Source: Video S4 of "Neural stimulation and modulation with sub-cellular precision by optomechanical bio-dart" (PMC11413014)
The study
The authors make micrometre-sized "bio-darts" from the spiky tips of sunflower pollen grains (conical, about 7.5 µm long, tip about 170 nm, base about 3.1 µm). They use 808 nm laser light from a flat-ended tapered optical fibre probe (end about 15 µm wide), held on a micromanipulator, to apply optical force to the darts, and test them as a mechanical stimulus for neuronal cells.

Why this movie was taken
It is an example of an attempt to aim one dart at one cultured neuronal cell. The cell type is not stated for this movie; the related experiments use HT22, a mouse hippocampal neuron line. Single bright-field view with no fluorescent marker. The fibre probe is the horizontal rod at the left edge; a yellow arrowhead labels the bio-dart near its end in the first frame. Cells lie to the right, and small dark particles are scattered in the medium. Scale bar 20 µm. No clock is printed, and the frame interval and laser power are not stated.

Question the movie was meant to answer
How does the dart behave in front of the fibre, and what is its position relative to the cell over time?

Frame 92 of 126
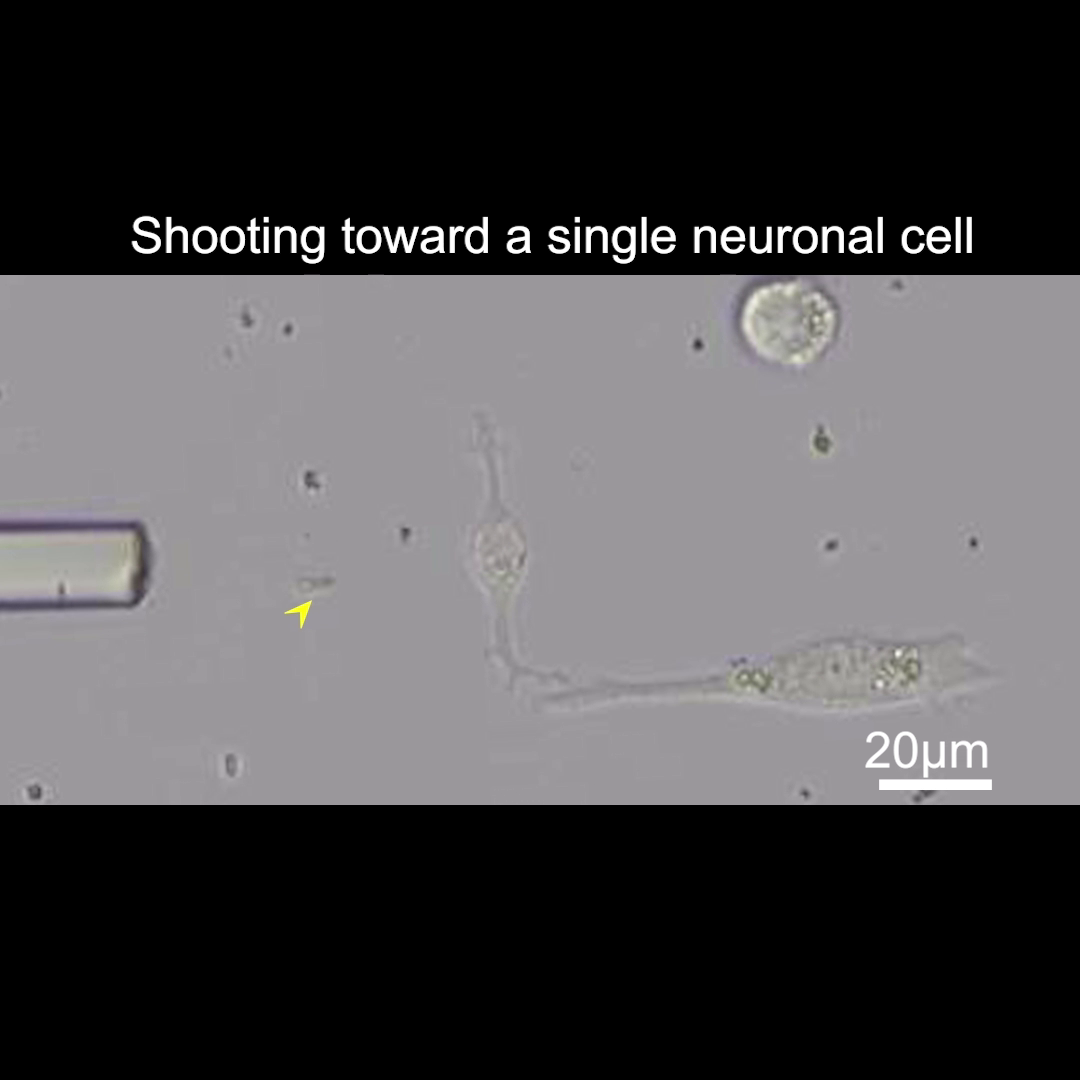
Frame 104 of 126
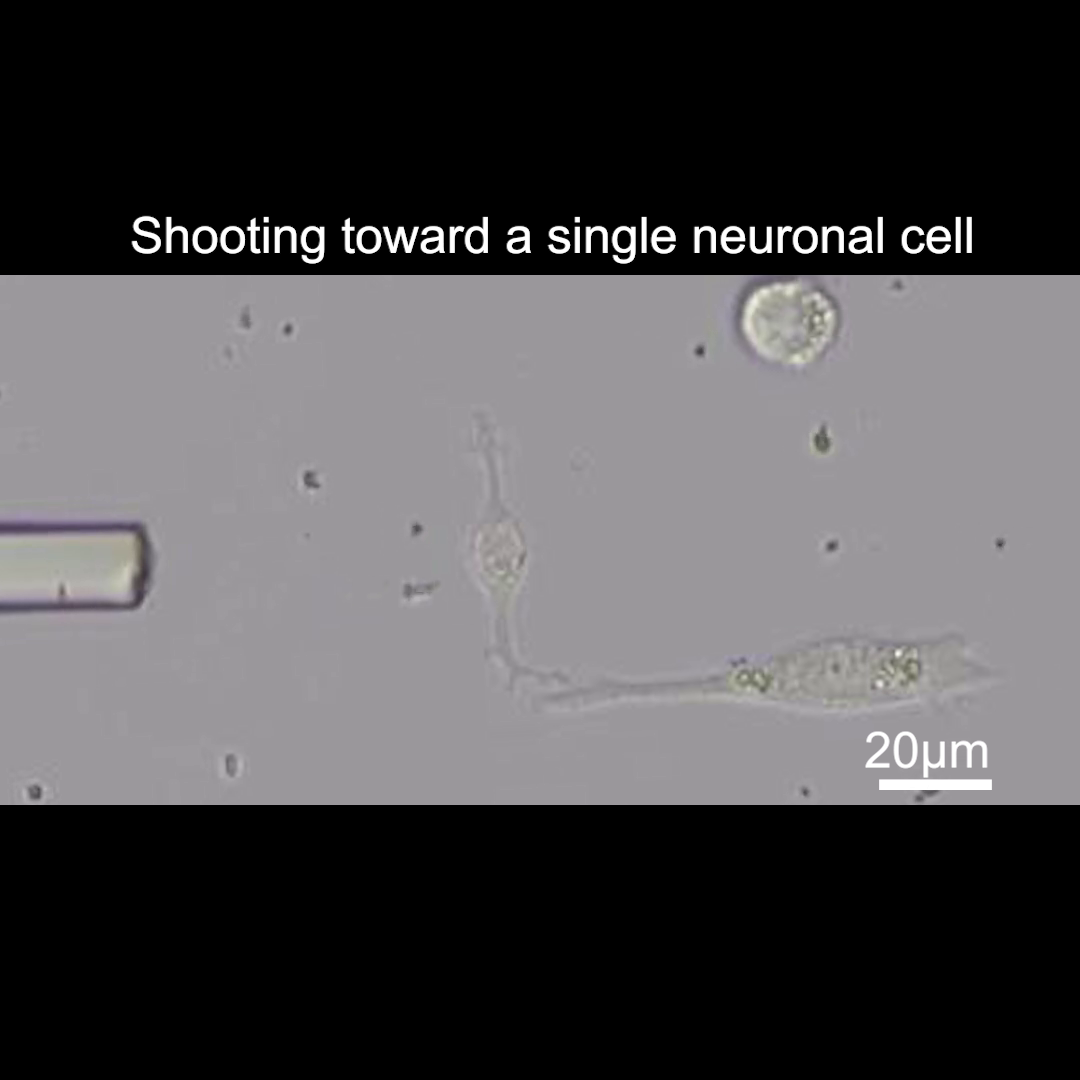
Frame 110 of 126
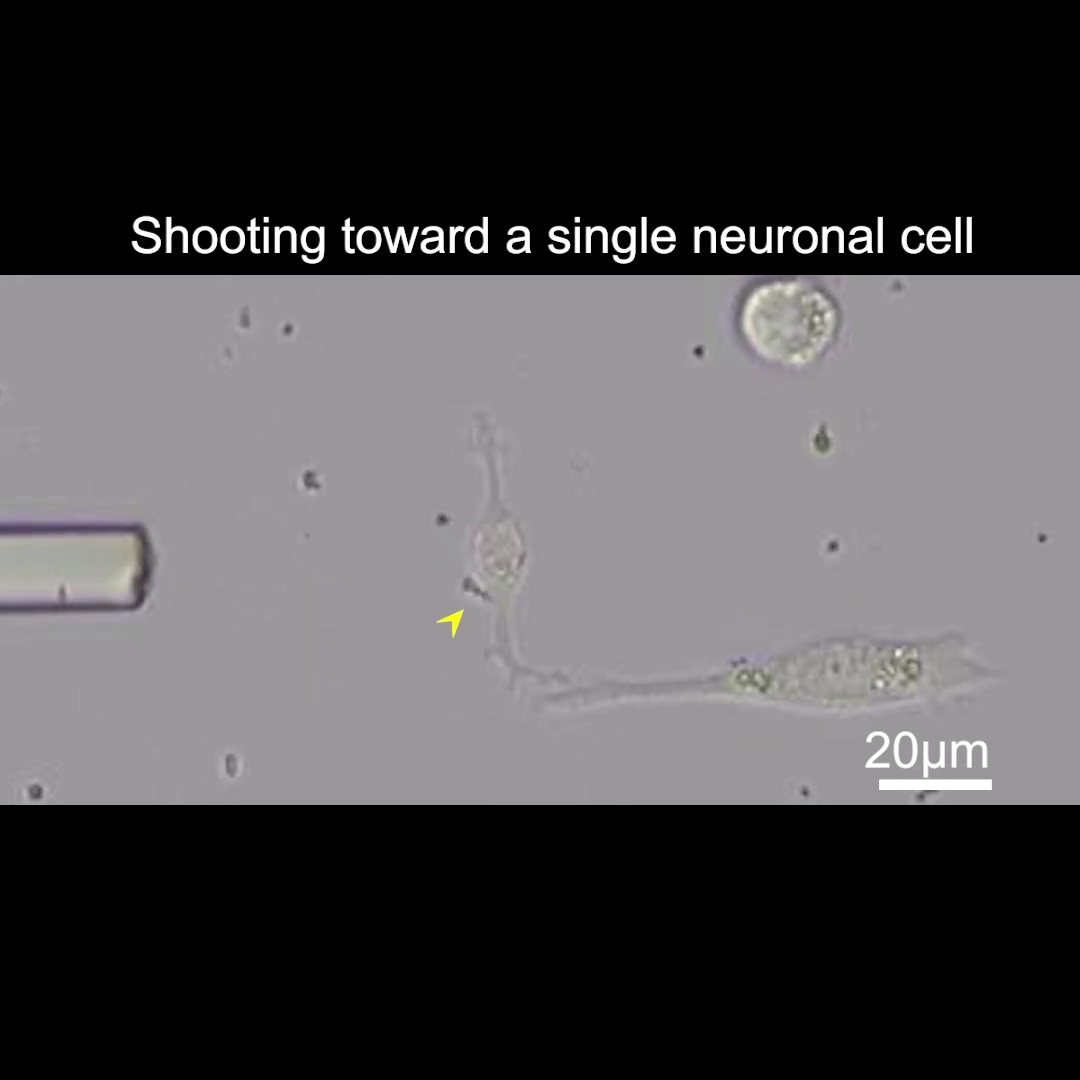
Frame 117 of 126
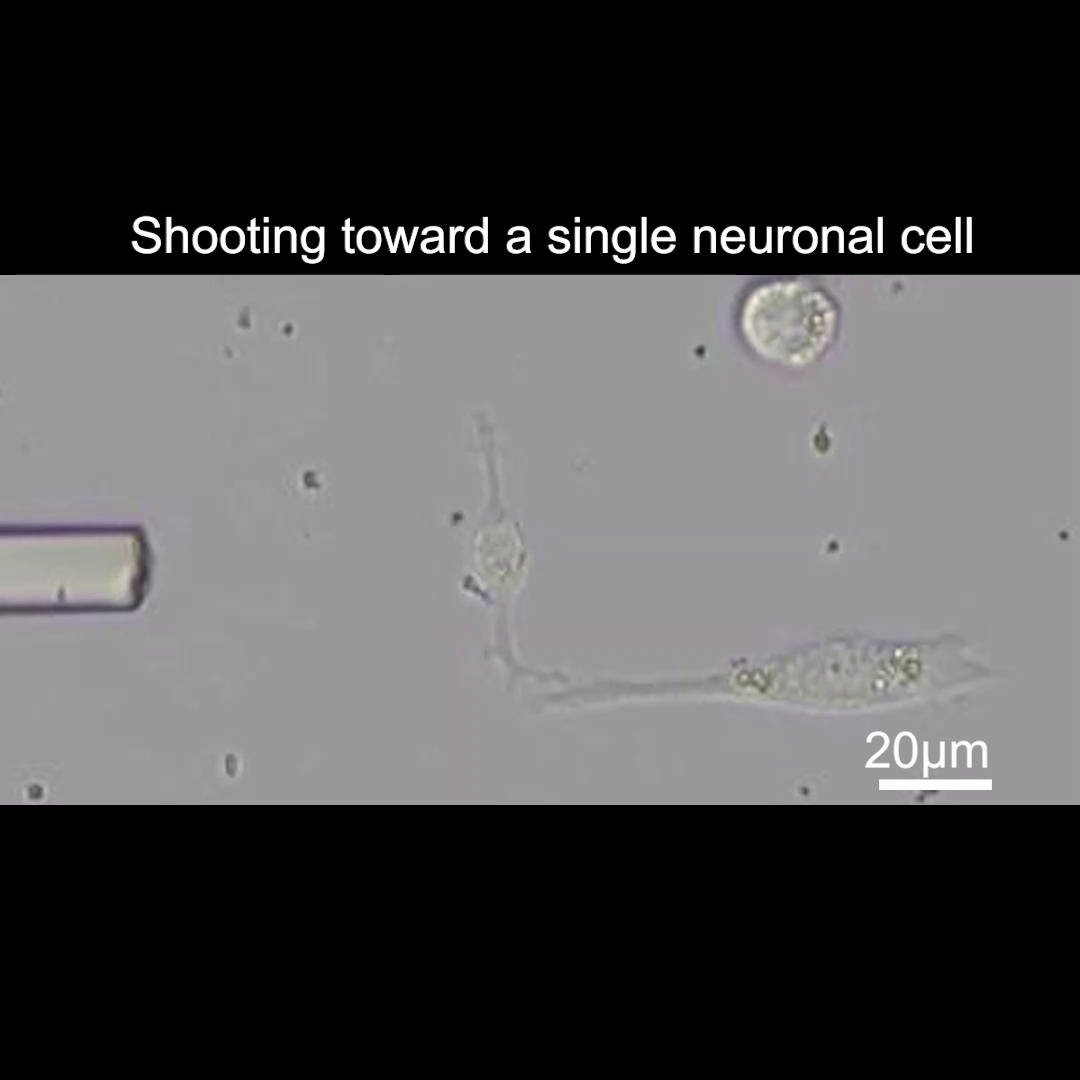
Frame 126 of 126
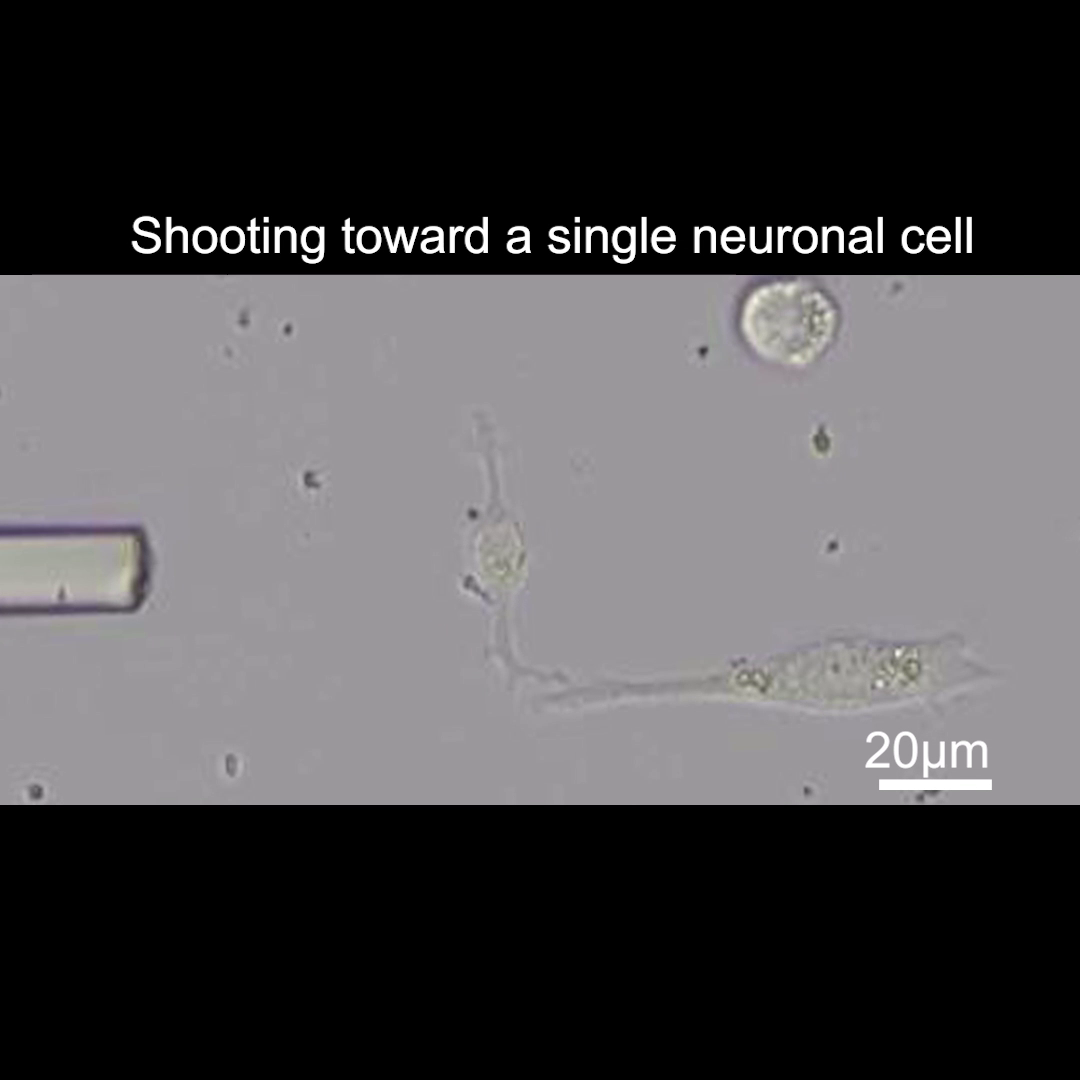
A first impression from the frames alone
The dart stops at the cell edge, pivots about its narrow end and stays there although the drive continues. Seen: the dart is nearly parallel to the fibre axis at frame 105. By 108-110 its broad base has swung more than 2 µm toward the soma while the narrow end hardly moves, leaving it about 35° oblique. It then stays within about 0.5 µm to frame 126, while two free particles keep moving forward. Known: a freely pushed rod at negligible inertia would keep translating; rotation about one end needs a hold at that end. Inference: the tip has been caught by the membrane, its sugar-rich coat, the dish beside the cell, or a wedge between soma and dish. The swing is toward the soma and the fibre axis, so flow bending round the cell or light pressure on the free base could have turned it. Tethering to the cell surface is the biologically interesting option, because the cell would then take a sustained lever load at the soma-process junction rather than a brief hit.

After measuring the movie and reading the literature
Light-driven dart stops at cell and pivots
In two of two film clips where a light-pushed pollen dart hits a cell, the point stops at the cell and the blunt end swings 30 to 40 degrees toward the cell body, although still pictures in the same paper show other darts that rest nearly straight.

What holds the dart is untested. The deciding tests, a z-stack, switching the laser off after arrest, and a dart caught on bare dish, are not in these files.

What is seen is clear. In this movie one dart reaches the margin of a bipolar cell and its narrow end stops. The broad base moves 3.1 µm toward the soma and 1.3 µm forward, while the visible narrow end shifts about 0.7 µm. The angle goes from -1° to about 42°, and the dart then stays within 0.1 µm. The cells move less than 0.04 µm, so this is not drift. Free particles keep moving forward, at about half the rate late on. Time is uneven between frames 104 and 105, so arrival speed is unknown.

A second dart, on a red blood cell in Video S3, does the same with a swing of about 31°. That makes 2 of 2 filmed head-on cell hits. Eight of eight free darts in the other movies keep within about 11° of level once aligned, including one passing close to a red cell.

The two events share a direction relative to the cell, not to the beam: one base moves toward the fibre axis and the other away from it, but both move toward the cell body. This argues against light centring as the common cause. The best reading is that the cell surface stops the tip and the pushed dart topples until its side meets the cell. That is inference. On lipid vesicles, round-tipped rods often go from tip to side contact without being pushed (PMC11025115), and the paper reports embedded tips.

Several results go against a wider claim. At least two of the three darts in Fig. 2l rest nearly in line with the laser. The swing in this movie slows after its largest step and fits a decay, so its time course does not itself show toppling. The dart's contrast changed on arrival, so it may have changed height and touched the dish. No movement of the soma or indentation above control was found. Tethering and simple pressing cannot be told apart.

The paper reports embedding and retention but, in what I could read, not the pivot; its red-cell figure stops at contact. Supplementary images could not be opened and may show it. What remains is a small new instance of known rod-on-membrane behaviour, and a caution that in two filmed cases the contact outlasted the first hit.

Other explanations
1. Light force turns the free base toward the beam axis. FOR: S4 direction. AGAINST: red-cell base moves away from its axis; a free particle near the S4 cell drifts away from the axis, y 533 -> 514. Fibre tilt and beam profile at the cell unknown. About 12% as main cause.
2. Flow bent round the cell turns the dart. FOR: free particles are carried forward in S4. AGAINST: a dart passing close below a red cell in S2 blood keeps its angle (-7 to 9°), n = 1, a different cell and not arrested. About 8%.
3. Tip caught on the dish or wedged between cell and dish. FOR: other debris is stuck in the field; dart contrast changed on arrival. AGAINST: arrest at the cell edge in both clips; free darts did not arrest, but no dart height is known. About 15%.
4. Change of pitch seen in projection. Length changed, so some is possible, but the base moved 3.1 µm sideways. About 5%.
5. Drift or editing. Drift excluded (0.04 µm). The time jump at 104-105 affects approach speed, not the pivot at 107-113.

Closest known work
Nearest opened: PMC11025115 (passages): micrometre rods on lipid vesicles; round-tipped rods frequently go from tip to side attachment, by adhesion alone. Left as new: a conical dart, driven by light, at living cells, 2 events; cause not shown to be the same.
PMC11413014 (source): tip embedding and darts resting on cells; no pivot in what I read.
PMC5333412 (passages): nanowire uptake; cites rotation of nanotubes at entry and theory of near-parallel contact at high membrane tension. The cited originals were not opened.
PMC11912328 (search abstract only): light-driven motor that penetrates membrane.

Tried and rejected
Drift. Beam centring as sole cause. Impact speed at 104-105 (time jump). Membrane indentation in S4: not detected above control. Toppling from the S4 time course: not supported by it. First tracking of free darts failed; repeated with background subtraction. Supplementary images not available. Further literature searches gave no closer match.

